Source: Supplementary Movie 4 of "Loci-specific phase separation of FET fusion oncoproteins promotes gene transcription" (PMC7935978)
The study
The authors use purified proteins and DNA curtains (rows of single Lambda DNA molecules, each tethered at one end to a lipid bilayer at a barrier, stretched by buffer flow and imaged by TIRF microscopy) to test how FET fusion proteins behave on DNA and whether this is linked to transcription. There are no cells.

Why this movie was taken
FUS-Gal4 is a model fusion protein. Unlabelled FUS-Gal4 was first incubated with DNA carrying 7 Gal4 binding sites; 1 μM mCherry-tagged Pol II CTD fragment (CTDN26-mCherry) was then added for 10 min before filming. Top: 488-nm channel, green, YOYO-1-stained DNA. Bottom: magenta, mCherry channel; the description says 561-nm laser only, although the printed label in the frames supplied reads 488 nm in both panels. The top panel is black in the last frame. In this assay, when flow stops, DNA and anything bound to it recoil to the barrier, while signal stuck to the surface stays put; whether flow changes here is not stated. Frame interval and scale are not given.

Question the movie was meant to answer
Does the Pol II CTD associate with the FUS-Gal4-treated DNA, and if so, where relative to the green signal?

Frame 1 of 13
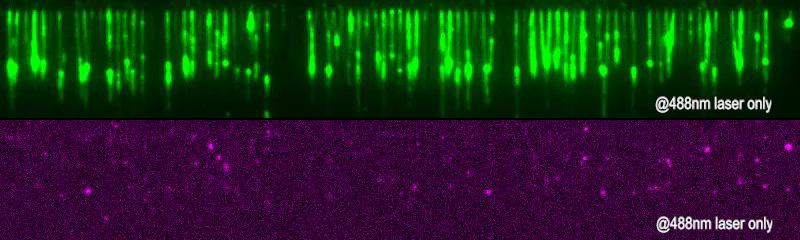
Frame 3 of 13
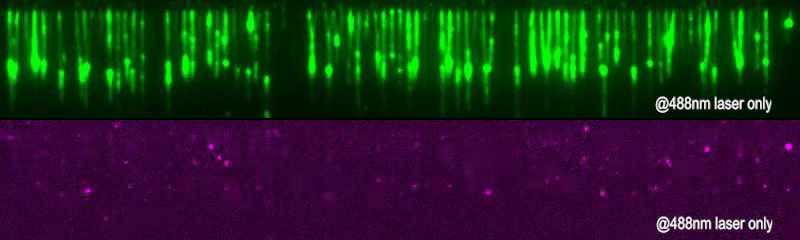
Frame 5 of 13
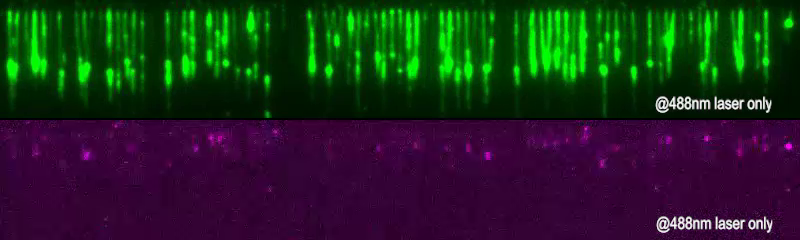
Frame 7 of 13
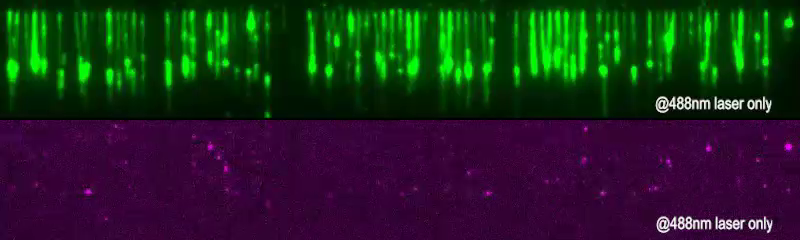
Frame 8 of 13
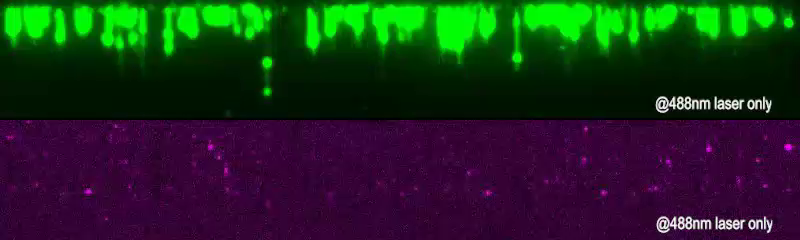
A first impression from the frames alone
Two neighbouring tethers seem to converge on one clump, and this probable DNA-DNA junction carries one of the brightest mobile CTD puncta. Seen: one dense YOYO-1 clump is joined to a smaller blob on its right by a slanted DNA segment, although flow should keep separate tethers parallel. The V shape is present in frames 1-7 and again in frames 9-11 after the DNA recoil. One of the brightest mobile mCherry puncta sits at the clump's position when extended. Two other bright mobile puncta also lie on thick or closely paired clumps. Inference: FUS-Gal4 may hold two DNAs together in trans, and a junction pooling two DNAs' worth of FUS domains could recruit more CTD than a clump on one DNA. This could partly explain the uneven CTD loading. Other convergent strands in the dense group to the right have no equally bright CTD, so a junction is not sufficient.

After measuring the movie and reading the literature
Two neighbouring DNAs share one CTD-bearing protein clump
Two DNA strands anchored at neighbouring points bend into one clump that carries a bright spot of the polymerase tail fragment; the paper already describes such joined DNAs, and in this one movie it is suggestive but unsettled whether joined clumps hold more of the fragment than others.

Two DNAs anchored about 8 px apart bend towards each other and meet in one clump, with one tail beyond it. The shape is present in 10 of 10 extended frames and is the same before and after recoil. The clump lies 3.8 and 4.8 px off its two anchoring lanes. DNA and CTD both leave when flow stops, and the CTD spot returns. A surface snag or blur is therefore unlikely. The CTD spot is fourth brightest of those that move.

What is not tested comes first: nothing in this file shows what holds the DNAs together, or that joining causes CTD loading. FUS-Gal4 is unlabelled. The paper found fusion in 24 of 64 pairs with it and none without, and Movie 3 shows one such merger. Against a simple reading, Supplementary Fig. 6c shows many Y- and V-shaped DNAs with FLI1DBD, which lacks the FET domain, although with a different protein and in low salt. Supplementary Fig. 4, with too little FUS-Gal4 or with Gal4DBD, shows mostly parallel DNAs.

Joining itself is in the source paper: Fig. 3b shows and counts it, and Fig. 3a draws CTD on joined DNAs. Fig. 3h plots position only, so the paper does not ask whether joined clumps hold more CTD.

I asked that within this movie. Classed by lane distance alone, joined clumps had twice the median CTD, 24.8 against 12.5, but p=0.09, and 0.46 after YOYO-1 regression. That method missed clear two-armed cases. Adding a green-only two-arm tracer gave 8 joined clumps against 36 others: medians 38.1 and 11.8, p=0.008, or 0.024 without the target. Among YOYO-1-rich clumps the difference remained (p=0.009; 0.024 without the target). After regression on YOYO-1 it fell to p=0.048, and 0.13 without the target. Looser thresholds gave 0.11-0.25 after regression. Three of 8 joined clumps and 1 of 36 others were bright, but two joined clumps, x=11 and x=703, were almost empty, and x=765 on one lane was bright. I combined the classifiers after seeing the values, and YOYO-1 is saturated. The link is suggestive, and more condensate at a join could explain it.

In the FLI1DBD control joined DNAs are common but only five CTD puncta are marked, so a join alone is not enough. No other movie opened can test the link. The passages read of the group's later protocol paper do not compare it either.

Verdict: a real example of a junction already reported, with an unsettled association to CTD load in one movie.

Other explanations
1. Surface snag or stuck spot (about 3%). For: x=788 is stuck. Against: DNA and CTD at the target recoil and return.
2. Blur of two parallel DNAs (about 4%). For: saturation. Against: bent arms, clump off both lanes, single tail.
3. Joining without FUS condensate: DNA-binding-domain bridging, salt or entanglement (about 15% as the cause of this V). For: Supplementary Fig. 6c, FLI1DBD without the FET domain, shows many Y- and V-shaped joined DNAs. Against: that is a different protein at 25 mM KCl; the paper saw no fusion without FUS-Gal4, and Supplementary Fig. 4 with 10 nM FUS-Gal4 or 150 nM Gal4DBD shows mostly parallel DNAs, with at most one V-like shape in 4b(i).
4. CTD load follows the amount of condensate or DNA, not the join (about 45%). For: association weakens after YOYO-1 regression (0.048 to 0.25; 0.13-0.42 without target); two joined clumps nearly empty. Against: it remains among YOYO-1-rich clumps, although YOYO-1 is saturated.
5. Chance and selection (about 20%). For: one movie, several classifiers, 3 bright joined clumps.
In 6c joined DNAs are common but only five CTD puncta are arrowed, so joining alone does not recruit CTD.

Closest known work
PMC7935978 (opened, with Fig. 3, Supplementary Figs 4 and 6, review file): same trans joining in the same assay, and a cartoon with CTD on joined DNAs. Left as new: only a comparison of CTD load on joined and other clumps.
PMC10195810 (opened at matching passages): same group's protocol for CTD recruitment by EWS-FLI1 condensates, with recoil as the test of binding; counts efficiency, no junction comparison in the passages read.
PMC7932698 (abstract only): HP1 DNA condensates; no CTD.
PMC10393192 (abstract only): Rec114-Mei4 condensates and DNA bridging; no polymerase.

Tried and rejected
Top-down tracer: jumps between neighbouring tethers, not used for counts. Two-arm tracer alone: 3 V clumps (x=85, 546, 739), missed the target; p=0.014, and 0.041 after YOYO-1 regression. Lane distance alone: missed x=85 and 739; p=0.029-0.097 uncorrected, 0.32-0.54 corrected over four thresholds. List of V shapes by eye, not blind to CTD: p=0.004 with x=85 counted as joined, 0.017 without it; minus the target 0.010 and 0.041; not relied on. My first version called the CTD link weak from the lane test alone; the combined test made that too strong, so I raised its probability.

